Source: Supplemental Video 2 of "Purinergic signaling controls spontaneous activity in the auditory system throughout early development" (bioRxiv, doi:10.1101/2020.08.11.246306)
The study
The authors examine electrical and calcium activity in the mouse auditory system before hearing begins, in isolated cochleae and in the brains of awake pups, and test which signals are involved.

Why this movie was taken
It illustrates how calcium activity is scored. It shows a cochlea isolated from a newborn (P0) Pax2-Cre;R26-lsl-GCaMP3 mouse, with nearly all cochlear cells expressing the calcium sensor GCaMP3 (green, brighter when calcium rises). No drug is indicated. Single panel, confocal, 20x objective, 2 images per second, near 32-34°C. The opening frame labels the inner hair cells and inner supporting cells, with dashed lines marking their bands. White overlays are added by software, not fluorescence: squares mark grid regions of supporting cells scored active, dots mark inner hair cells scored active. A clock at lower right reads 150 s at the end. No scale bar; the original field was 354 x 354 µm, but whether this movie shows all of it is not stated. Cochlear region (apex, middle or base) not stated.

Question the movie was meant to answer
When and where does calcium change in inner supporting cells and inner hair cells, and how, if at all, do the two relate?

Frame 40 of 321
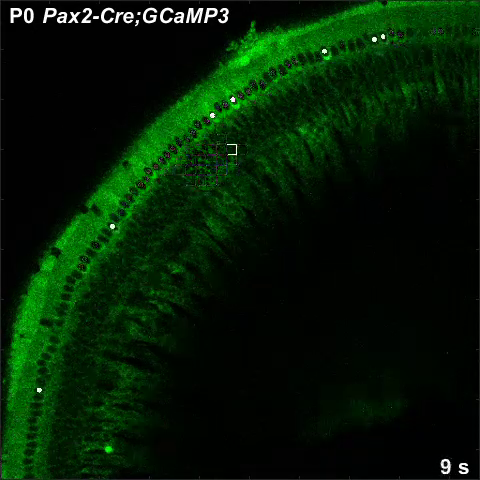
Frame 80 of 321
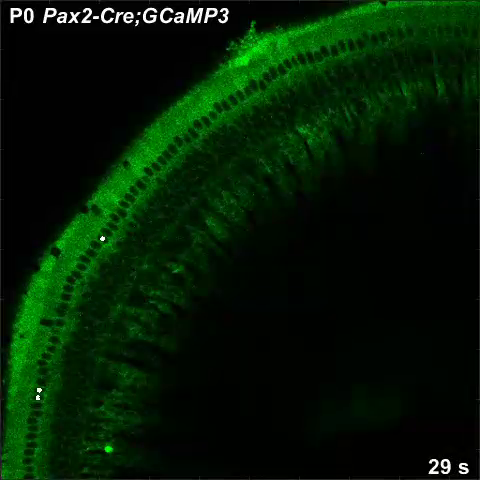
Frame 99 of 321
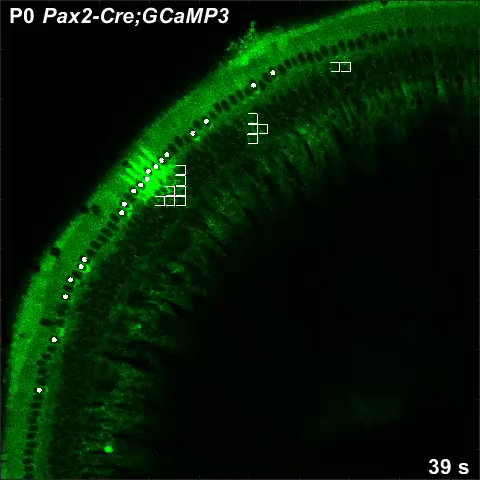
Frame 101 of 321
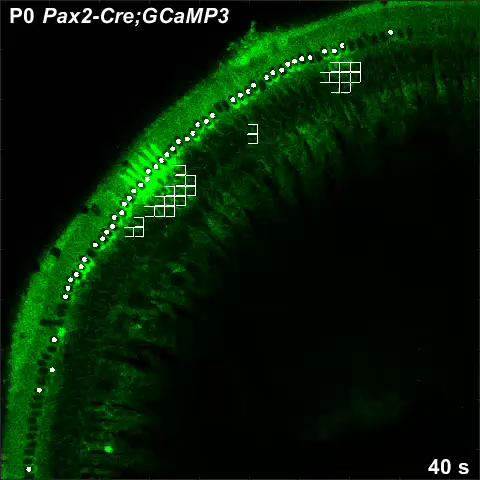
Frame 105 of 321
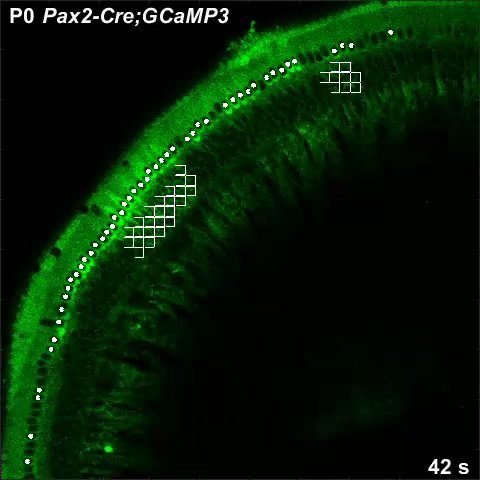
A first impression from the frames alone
One hair cell is scored again and again, both at rest and during events, like a pacemaker or hub cell. Seen: a dot falls on apparently the same hair cell at about 9, 22, 29, 31, 39-40, 58, 72, 135-136 and 138 s. At 29, 31 and 58 s there is no scored supporting-cell focus beside it, while most of the roughly one hundred visible hair cells are silent. The notes treated scattered hair cells as separate intrinsic or noisy cells and linked only a few of these times. Inference: independent activity may be concentrated in a few identifiable, more excitable hair cells rather than spread evenly. Such cells may also join supporting-cell events early because they sit near threshold; it is already scored at 39 s, before the large recruitment around it. A noisy region of interest with a low threshold would look similar.

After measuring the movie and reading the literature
Repeatedly firing hair cell, no pacemaker shown
One newborn-mouse hair cell really does light up in 11 separate episodes over two and a half minutes, but about three such cells are expected by chance among 83, and the same cell was almost silent on its own in a second recording of the same tissue.

Before hearing begins, inner hair cells fire mostly when waves in neighbouring supporting cells depolarise them (established). Is one hair cell in this P0 cochlea, scored again and again, a pacemaker or hub? The tests that would prove it, patch recording and stimulation, cannot be run on a movie; the tests that can be run came out against it or were too weak.

The observation holds. All dots the reader listed fall on one of 83 cells, at a fixed position, in 11 separate runs. At 29, 31 and 58 s no supporting-cell square was lit and at most one nearby hair cell was scored. Green outside the painted dot rose to 0.3-0.5 dF/F and the cell's basal rim visibly brightened. The dots in early compressed frames are less secure, and this cell has the noisiest trace of the row.

The interpretation does not hold. Two of 83 cells reach 11 runs; a Poisson row would give 2.8, although the real counts are tighter than Poisson, so that yardstick is lenient. Three of 83 cells share the top isolated count of 3, as a random deal would give. This cell's isolated activity drops from second to fiftieth between halves of the movie. It was early in two events, by 3 and by 0.5 frames, too few to call a trait.

Supplemental Video 3 shows the same field at another time, then under P2RY1 block. This cell joined coordinated events but had 0 isolated onsets at baseline and 1 in the drug. That shows no excess, but the baseline is short: silence there would occur by chance with P 0.04 to 0.26 even at its earlier rate.

Best account: sporadic solitary transients plus wave-driven recruitment, with the most-scored cell picked afterwards. What causes the solitary rises is untested. They are known from explants (PMC6077211) and live mice (PMC11695946). Figure 5E plots them, apparently from this same cochlea, and looks uneven from trace to trace in the drug, without comment in its legend.

Evidence that hair cells are not all alike remains, and speaks partly against a uniform row. My own detection finds isolated onsets more uneven than chance in video 2 and in the drug, and counts correlate between the two baselines (rho 0.38). The correlation shrinks to 0.02-0.38 after controls, video 2 does not predict the drug phase (rho 0.13, P 0.24), and this is one cochlea. It does not single out this cell.

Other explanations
1. Stable pacemaker or hub cell: about 4%. For: 11 runs, one of 2 of 83; early once by 3 frames; larger response than its immediate neighbours at 97-101. Against: loses its rank within the movie, no excess in video 3 (power limited at baseline); adjacent cells stay low at 137-139.

2. Threshold flicker or noisy ROI as the whole account: about 6%. For: highest frame-to-frame variation, low resting brightness, single-frame dots in smeared frames. Against: multi-frame rises at 83-85 and 137-139 outside the dot.

3. A temporary excitable period in the first half: about 15%. For: raised baseline around frames 63-105 and rank 2 falling to 50. Against: with so few events it cannot be told from a chance cluster.

4. Dots on different neighbours: excluded by position.

5. Supporting-cell event outside the frame: unlikely at 83 and 137, as neighbours are not co-scored. A transient in the phalangeal cell wrapping this hair cell cannot be separated at this resolution.

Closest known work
Nearest: PMC6077211 (Eckrich 2018, passages read). Same - individual hair cells in mouse explants show both autonomous and wave-coupled calcium transients. Differs - faster imaging, older pups in the examples read; no stable hub cell in the passages read.
PMC11695946 (Nat Commun 2025, passages read): about 27% of hair-cell transients in live mice are single-cell and smaller than coordinated ones. Differs - in vivo, P3-P10.
PMC7015667 (Babola 2020, passages read): uncorrelated transients rise when P2RY1 is blocked or lost; population level.
PMC6262317 (passages read): transients with silent periods, synchronised neighbours.
PMC5242392 and PMC9929643, passages read: intrinsic hair-cell action potentials modulated by supporting-cell waves.
PMC13237392 (review, passages read): intrinsic firing is disputed.
Left as new for this cell: nothing.

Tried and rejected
Overlay-only flicker (rejected as whole account). Mis-registration (rejected). Early recruitment as a trait of frequent firers (rho -0.22, P 0.06, not established). Split-half stability of scored rest activity (rho 0.14, P 0.22) and of rest SD (rho 0.24, P 0.03, which also carries per-cell noise). Video 3 as a copy of the same stretch (rejected: high matches only at similar large events, no diagonal). Video 3 as a decisive test (withdrawn after the power check). Searches for hub, pacemaker or cell-to-cell variability in this tissue found no match. Not run: patch recording, stimulation, uncompressed data, further cochleae.

